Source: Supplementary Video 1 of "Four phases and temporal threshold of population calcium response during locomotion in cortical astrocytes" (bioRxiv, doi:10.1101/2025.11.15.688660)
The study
The authors use two-photon microscopy to image calcium in astrocytes in layer 1 of the primary somatosensory cortex of awake, head-fixed male C57BL/6 mice. The mice stand on a freely rotating disk and can rest or run. The authors ask how individual calcium events add up to the activity of the whole astrocyte population.

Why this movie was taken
It introduces the preparation and image processing. Astrocytes express the calcium sensor GCaMP6f (brighter when calcium rises), delivered by the virus AAV9-gfaABC1D-GCaMP6f. Four panels, left to right: "behavior" (infrared camera view of the mouse), "raw" (noisy fluorescence), "denoised" (fluorescence after denoising) and "ΔF/F" (change in fluorescence relative to each pixel's slowly varying baseline, in false colour). The printed clock runs from 0.0 to 73.3 s, about 0.32 s per frame. The imaged field in the paper is 550 × 550 µm; no scale bar is seen. A thin blue line at the lower right is unlabelled.

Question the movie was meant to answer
How does astrocyte calcium vary across the field and over time, and does it relate to what the mouse is doing?

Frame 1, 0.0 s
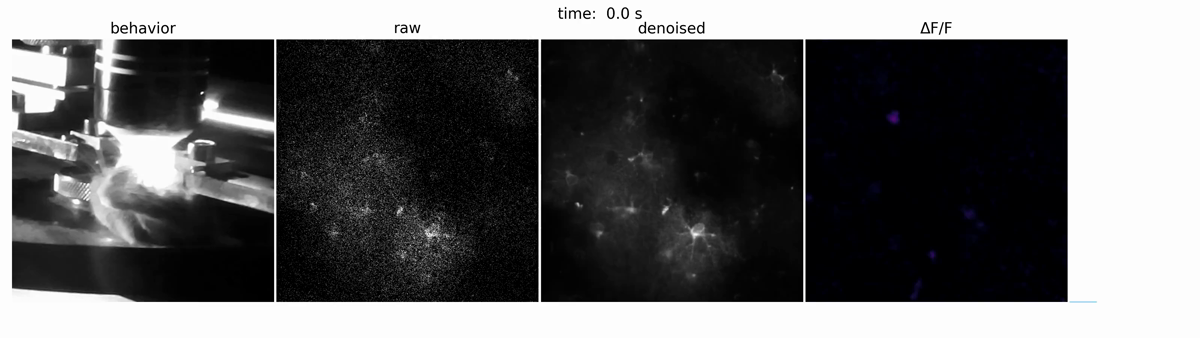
The system is a population of astrocytes in layer 1 of the somatosensory cortex of an awake mouse. Each astrocyte spreads branches and very fine leaflets through its own territory, touching synapses and sending endfeet onto vessels. Astrocytes signal largely through calcium. In other work, small events arise in the processes from channel entry and store release, while arousal and locomotion release noradrenaline, which acts through α1 receptors and IP3 to raise calcium across many cells within seconds. The experiment asks how local events build into such population activity, and whether they follow behaviour.

At the start the population is nearly quiet. GCaMP6f shows one astrocyte with a bright soma and radiating branches, plus dimmer cells and scattered processes, yet ΔF/F is close to baseline almost everywhere. Resting brightness therefore probably reflects mainly sensor expression and focal depth, along with baseline calcium, rather than ongoing activity. The exceptions are a few isolated patches, the strongest roughly 25 µm across if the panel spans the full field. That is smaller than a typical astrocyte territory, so calcium is probably raised in only part of a cell. The mouse is head-fixed under the objective; one frame cannot show whether it is resting or running.

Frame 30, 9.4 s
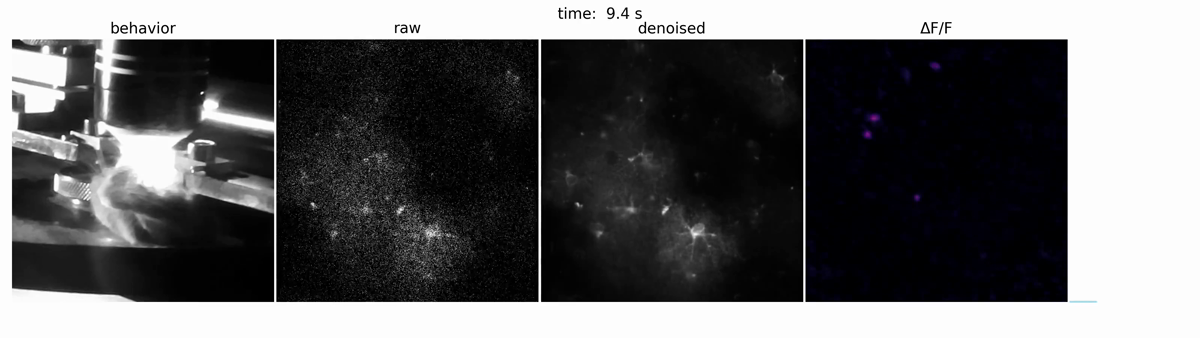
The astrocytes stay in a low-activity state in which small parts of single cells raise calcium independently, with no sign of a shared drive. The patch that was strongest at the start fades within about 2 s. A second site, far from it, rises and falls between about 2.5 and 4.5 s. A third then rises at about 4.5 s, is strongest near 6 s and is weakening by 9.4 s, without spreading. By then, three other spots have appeared. Two lie roughly 35 µm apart, close enough to belong to one astrocyte, though cell borders cannot be seen.

Events lasting seconds and confined to about 13–20 µm suggest calcium release or entry within groups of fine processes, cleared by pumps before it can recruit the rest of the cell. Local synaptic activity or spontaneous channel opening could trigger them; the movie cannot tell which. The brightest astrocyte's soma shows no clear ΔF/F rise, supporting the view that its brightness is mainly resting signal. The mouse's posture barely changes and the unlabelled bar stays almost flat, so it is probably resting, consistent with little noradrenaline-driven recruitment.

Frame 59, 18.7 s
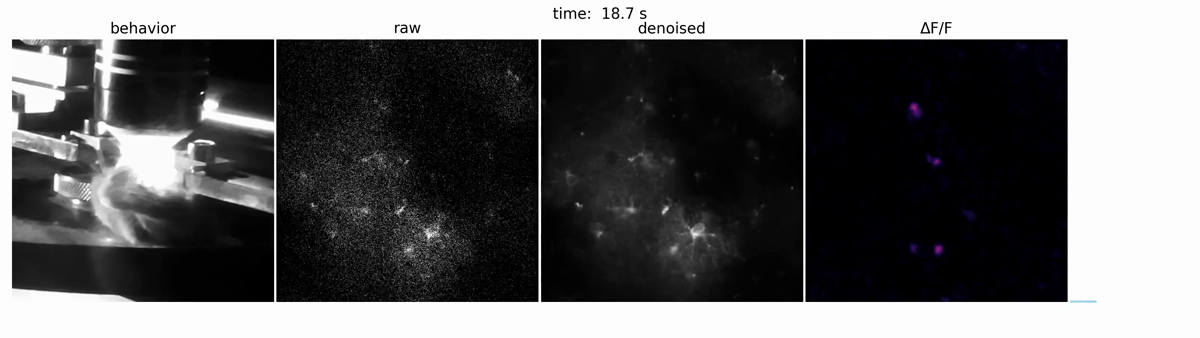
The astrocyte population stays in its sparse, local mode, but activity is uneven in time: it ebbs to almost nothing between about 14 and 16 s, then at least four separate sites rise within about 2 s. Some microdomains hold or regain calcium. The site that peaked near 6 s rises again at 11–12.6 s and lingers to about 15.5 s, whereas the pair noted earlier is largely gone by 11 s. Another is weakly active near 13 s, dims, and rises again by 18.4 s, suggesting recurring hotspots, perhaps with locally excitable stores or persistent synaptic input.

At 17.1 s one site is bright; by 18.7 s it has dimmed while another, about 50 µm away, is bright. That could be a spreading signal, but no rise bridges them, so independent events are as likely. The second lies near the edge of the brightest astrocyte's arbor, whose soma stays flat.

The mouse's posture hardly changes, but the unlabelled bar flickers up briefly near 13.5 and 16.5–17 s. The second flicker precedes the cluster by about a second, so a small movement or a moment of arousal may have contributed; the first is followed by little, so chance remains possible.

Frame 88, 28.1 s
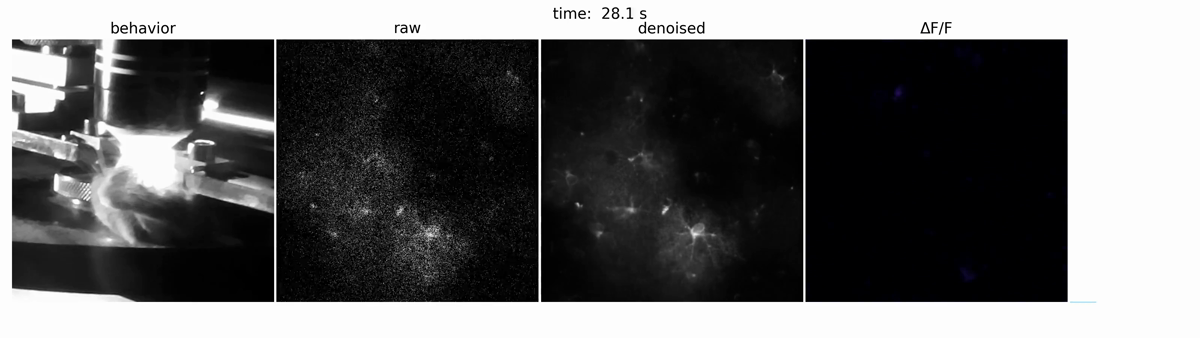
The astrocytes settle back towards baseline: the cluster of local events at 18.7 s ends without recruiting neighbouring cells. Most of those microdomains have lost nearly all their ΔF/F signal by 20.4 s, including the one beside the brightest astrocyte, where the matching small structure also dims in the denoised image. One site clears more slowly, still visible at 20.4 s and faint by 22–23 s. Its calcium release or entry probably lasted longer, or its pumps cleared calcium more slowly.

The cells are not silent. A new focus lights up for about a second near 20.7 s, well away from the others, and weaker rises follow, including one present at 26.5 and 28.1 s, about 50 µm from the slow site, so probably a separate event. Each is too weak or confined to trigger a regenerative wave.

From about 21 s this is the quietest stretch so far, and the unlabelled bar is completely flat, consistent with rest and little noradrenergic drive, though absence of movement does not prove low arousal. The lull shows that the earlier cluster was not the start of a population response, and fits, without proving, the idea that small movements raise local activity.

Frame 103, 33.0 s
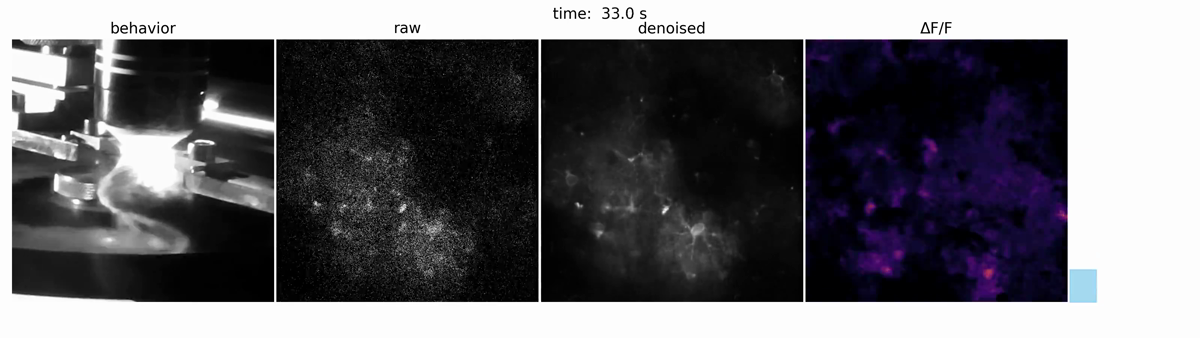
The astrocytes leave their sparse, local mode and enter a population-wide calcium rise as the mouse begins to move. Its limbs shift from about 29 s, a forelimb reaches out by 29.7 s, and the body stretches by 32.3 s. The unlabelled bar grows from 30.4 s. In the authors' companion recording the same bar grows between labelled locomotion start and end, so it very probably reports running speed.

Calcium follows with a lag: ΔF/F is faint at several scattered sites at 31.3 s, broad but weak by 32.3 s, and still rising at 33.0 s although the bar has shortened. Some early sites become strong hotspots, while others are overtaken and weaker signal fills the surrounding processes. No single front crosses the field, favouring a shared drive, probably noradrenaline acting through α1 receptors and IP3, over a wave passed from cell to cell. Uneven receptor or store sensitivity could explain the hotspots.

Recruitment is incomplete: the brightest astrocyte's soma lies in a gap with little ΔF/F and dims by about 15% below its resting level. Calcium there may dip, but running may also have shifted the focus slightly; landmarks hold position in the plane to about 2 µm.

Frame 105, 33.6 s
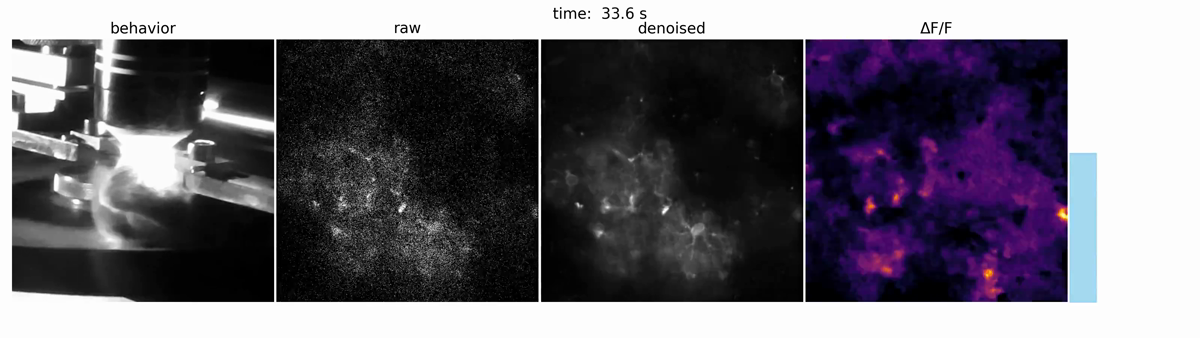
The astrocyte population is still on the rising phase of its shared calcium response, and the mouse is moving again. The presumed speed bar, which had shortened by 33.0 s, grows several-fold in 0.6 s as the hind body changes position. Calcium was already climbing before this second acceleration, so the rise probably still reflects the first bout, with noradrenaline and IP3 signalling outlasting movement. Renewed running may prolong it.

Calcium builds up in place: established hotspots strengthen without travelling, while diffuse signal intensifies across fine processes, further supporting a common drive. One hotspot, weak at 33.0 s, becomes among the strongest; it lies on a small branched astrocyte that also brightens in the denoised image. Two spots roughly 95 µm apart become joined by intermediate signal, through local spread or simply because the processes between them also rise.

The brightest astrocyte's soma remains in the low-ΔF/F gap, so recruitment is still uneven; its cell body may respond later or not at all.

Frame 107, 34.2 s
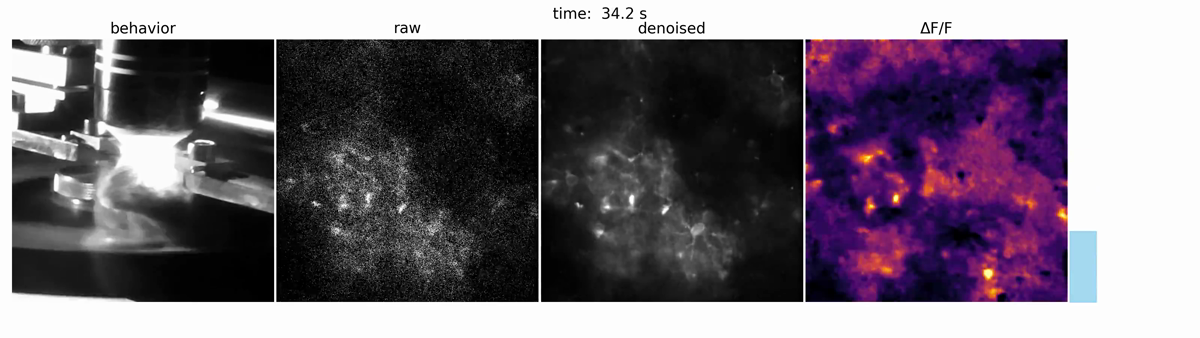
The astrocyte population keeps raising calcium while the mouse slows: the presumed speed bar falls by about half in 0.6 s, yet ΔF/F climbs across most responding areas. This supports a delayed shared signal, in which noradrenaline and IP3-driven store release outlast each burst of running, although GCaMP6f's own kinetics add some lag.

Existing hotspots strengthen in place, and diffuse signal rises together in separated regions, including along the far edge of the field beyond a still-quiet band. That again argues against a single travelling wave. Locally, a focus about 30 µm from a weaker earlier spot overtakes it, through spread or a later independent release; the denoised image brightens there too.

The brightest astrocyte now shows a clearer split: its soma and thick branches form a low-ΔF/F star while surrounding fine processes rise. Fine processes may therefore be leading the soma, as reported during locomotion in other work (PMC10278990). The soma is still somewhat dimmer than at rest, so part of the star may come from the cell slipping slightly out of focus as the mouse runs, or from a true fall in somatic calcium.

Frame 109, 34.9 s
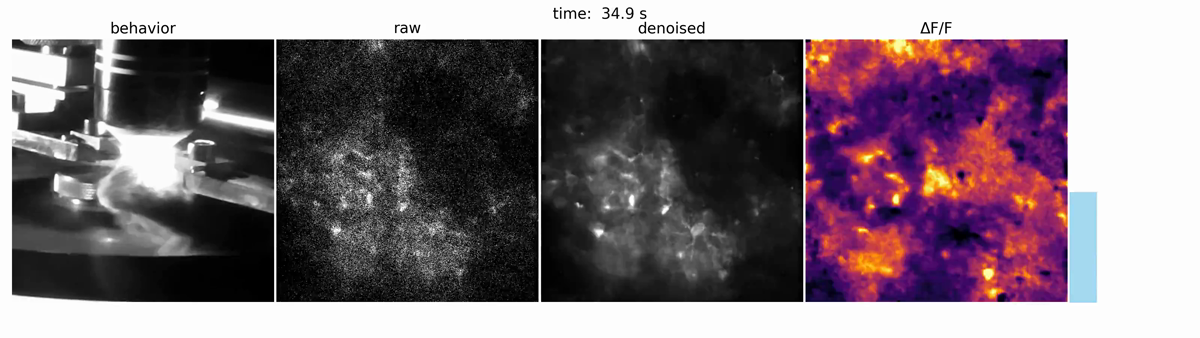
The astrocyte population is still being recruited, and the gain now comes mostly from whole territories filling with calcium rather than from the early hotspots. Near the middle of the field, a patch about 60 µm across, roughly one astrocyte's territory, goes from moderate to among the strongest ΔF/F in 0.7 s. It brightens nearly throughout, from a stronger edge, and keeps a sharp border on one side. This probably reflects IP3-driven store release amplifying itself within one cell, although cell borders are not labelled.

Processes at the far edge of the field surge at the same time, across a band that stays low, again favouring a shared drive. One early hotspot meanwhile dims, so its stores may be depleting or its pumps catching up; calcium clearance has begun locally before recruitment ends.

The mouse speeds up again, with the presumed speed bar growing by about half, so the earlier slowing was brief. This renewed running may add drive, but the rise preceded it. The brightest astrocyte's soma and thick branches remain low.

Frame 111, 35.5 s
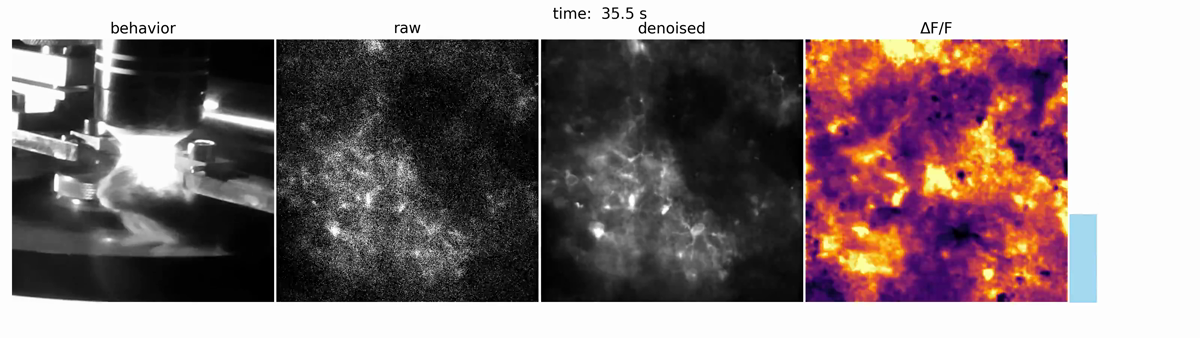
The astrocyte population is still raising calcium, and whole territories now join the response together. Beside the central patch, a region more than 100 µm across, large enough for several astrocytes, climbs steadily from moderate to high ΔF/F. Its far end, about 140 µm from that patch, becomes strong while the tissue between rises less. This argues against a front spreading from the patch and for shared noradrenergic drive, with each cell's own IP3-triggered store release setting the local gain. That region carries little sensor signal at rest, however, so light scattered from neighbouring cells could contribute. Separate territories, including those along the far edge, strengthen at the same time.

The central patch intensifies to the top of the display scale and widens only modestly, from about 50 to 70 µm, so its calcium may still lie mainly within one cell. Clearance remains local: one small early hotspot dims as its neighbours rise.

The presumed speed bar drops by about a fifth, then holds, so running continues while calcium climbs. The quiet band and the brightest astrocyte's soma and thick branches stay low. A small unresponsive spot about 15 µm wide within the active region is brighter than its surroundings at rest and barely changes, so it is probably an autofluorescent or unresponsive structure rather than a vessel.

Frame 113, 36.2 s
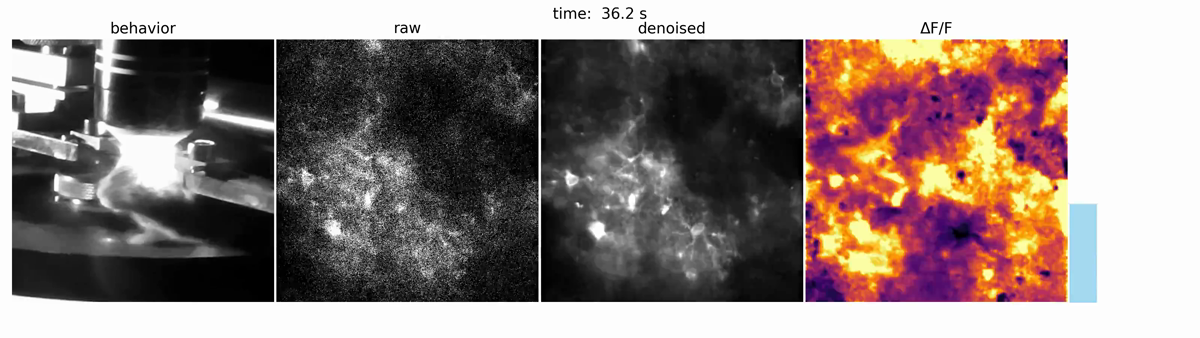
The astrocyte response now reaches compact, soma-like structures as well as fine processes. One body about 25–30 µm across, with short branches in the denoised image, has low ΔF/F at 35.5 s, becomes patchy and moderate at 35.9 s, and nears the top of the display scale by 36.2 s. So steep a rise suggests regenerative IP3-driven store release. Other work reports that cortical astrocyte somata respond once more than about a quarter of their arbor is active (PMC11649242), but how much of this cell's arbor was active cannot be judged without cell borders. A shift in focus could contribute, though neighbouring structures keep their shapes. A second, brighter soma-like structure, about 120 µm away, also strengthens.

Elsewhere, established territories intensify and widen slightly. Many now saturate the display, so their peaks cannot be judged. The quiet band rises only slightly, and the brightest astrocyte's soma still stays low: recruitment differs between cells.

The mouse keeps running: the presumed speed bar rises by about a quarter, then partly falls back, while calcium climbs throughout, consistent with a sustained, lagging noradrenergic drive.

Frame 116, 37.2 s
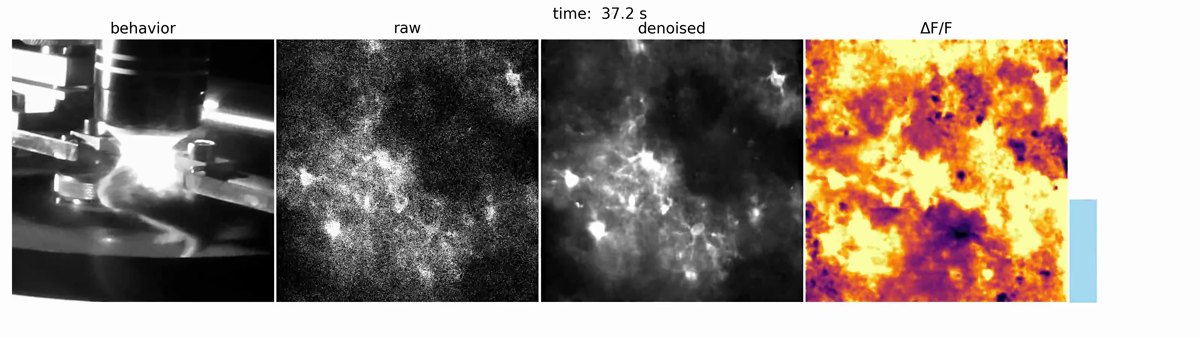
The astrocyte population is still being recruited, and another cell body now switches on abruptly. Near one corner of the field, a small branched astrocyte has low somatic ΔF/F at 36.2 s, shows a moderate patch at 36.5 s, and becomes bright in its soma and short branches by 36.8 s. Nearby processes were already active, so this supports processes leading somata, with IP3-driven store release becoming regenerative once drive is high enough. A second soma, beside the central patch, fills over the same half-second.

The central patch widens from about 80 µm to more than 90 µm with a spiky outline, then merges with neighbouring activity by 36.8–37.2 s. Calcium may be spreading along branches or into a neighbouring astrocyte, but a general rise crossing the saturated display limit would look similar.

The quiet band also rises, with a new focus inside it, so it is delayed rather than unresponsive. The brightest astrocyte's soma remains low in ΔF/F, though it has regained its resting brightness.

The presumed speed bar falls by about a quarter, then recovers, while calcium climbs without pause. The cells appear to integrate drive over seconds rather than follow each change in speed.

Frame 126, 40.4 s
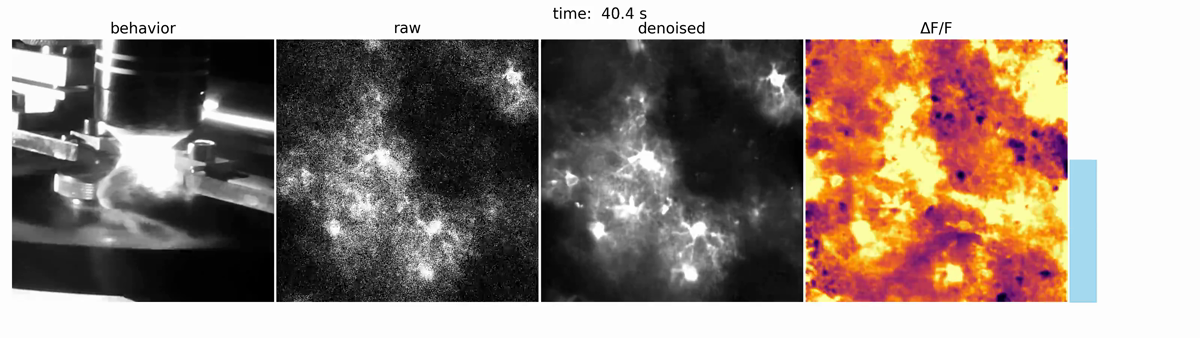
The astrocyte population passes its peak, and clearance now outpaces release in many territories while a few late cells are still switching on. ΔF/F is broadest at about 37.8 s, then falls patchily from 38.8 s as pumps refill stores and probably as IP3 drive wanes. The central patch and one corner of the field stay saturated, so release lasts longer there.

The astrocyte that had formed the low-ΔF/F star finally responds. Its soma and branches brighten in the denoised image, and a soma-sized rise emerges by 39.7 s and is clear at 40.4 s, several seconds after the processes around it. A dark edge beside it suggests a small tissue shift may contribute. A second soma about 95 µm away fills by 38.1 s and stays high. This strengthens the case for processes leading somata, and shows that the star cell was delayed rather than unresponsive.

The presumed speed bar falls to about a third by 39.4 s, then surges; the population's decline has not yet reversed, consistent with lagged drive or refractory stores.

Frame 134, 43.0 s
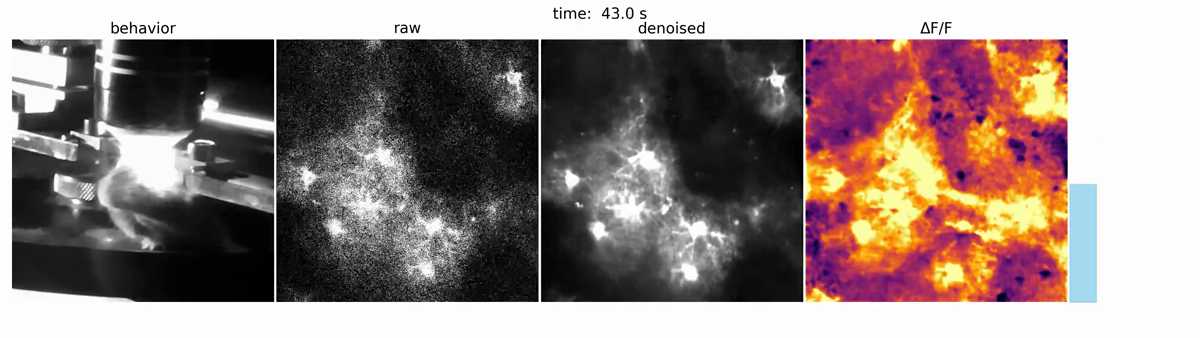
The astrocyte population keeps clearing calcium, but the signal is redistributing: diffuse activity in fine processes drains while cell bodies and nearby branches hold it, regain it or are still switching on. Processes across one side of the field fall to low ΔF/F, and the central patch retreats from one end, narrowing to a thin streak while the part around a soma stays saturated. A corner territory likewise shrinks toward its soma. Thin processes, with more membrane per volume, probably clear faster, while somatic stores may release longer.

Near one edge, the soma that switched on at about 36 s, and had dimmed by a fifth by 40.4 s, brightens again by 41.4 s and stays bright. This second rise, about 5 s after the first, suggests renewed release; in other work astrocyte somata oscillate during running (PMC10278990). The late star cell's soma also strengthens, and a branched astrocyte beside the central patch fills. These two support somata following processes.

The presumed speed bar nearly doubles by 42.0 s, then falls by more than half. Even this fastest running does not restore the population rise, favouring depleted stores, desensitised receptors or fading noradrenaline over simple lag, although single somata can still respond and a delayed rebound remains possible.

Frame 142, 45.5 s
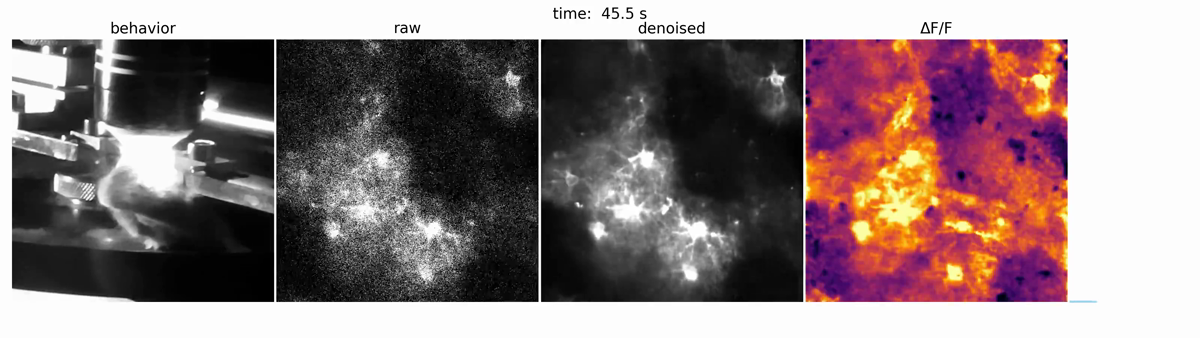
The astrocytes keep clearing calcium as the running bout ends, and the remaining signal shrinks towards cell bodies and thick branches. The presumed speed bar collapses by 43.9 s and is nearly zero by 45.5 s. ΔF/F was already falling, so stopping did not start the decline; it even slows between about 44 and 45 s, then steepens, as if drive from the last fast running had briefly lingered. The fast running near 42 s has still produced no rebound after about 3.5 s, longer than the initial lag, making a delayed response less likely and favouring depleted stores or desensitised receptors.

The central patch breaks up around a soma and a branched astrocyte below it, and its bridge to the neighbouring territory fades over about 2 s, mostly in place rather than as a retreating front. The quiet band drops lowest. The late star cell and the soma about 95 µm away remain high.

Somata do not all hold calcium, however: the edge soma, high since about 36 s apart from one partial dip, now drains steeply between 44.6 and 45.5 s. Its release thus lasted about 9 s, ending earlier than in other cell bodies, so release duration probably differs between cells as well as between compartments.

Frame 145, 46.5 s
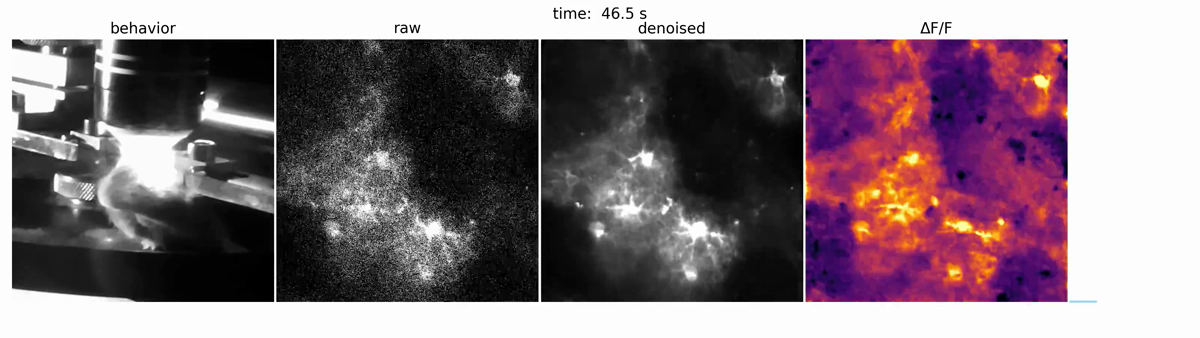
With the mouse still, the astrocyte population clears calcium quickly, and cell bodies that had held it are now draining too. The presumed speed bar stays near zero. ΔF/F falls in place across separated territories within 1 s, with no retreating front, so SERCA and plasma-membrane pumps probably outpace a release that is ending everywhere. A general loss of brightness or focus is unlikely, because the late star cell stays bright.

In the central patch, the branched astrocyte goes from a saturated star to thin streaks along its branches, and the soma above it shrinks to a small core. Here thick branches hold calcium at least as long as the cell body, so compartment alone does not set clearance.

The soma about 95 µm from the star cell, still high at 45.5 s, now fades. The star cell, among the last to respond, and the corner soma persist, while the corner cell's surrounding processes dim. Late onset may partly explain the star cell's persistence.

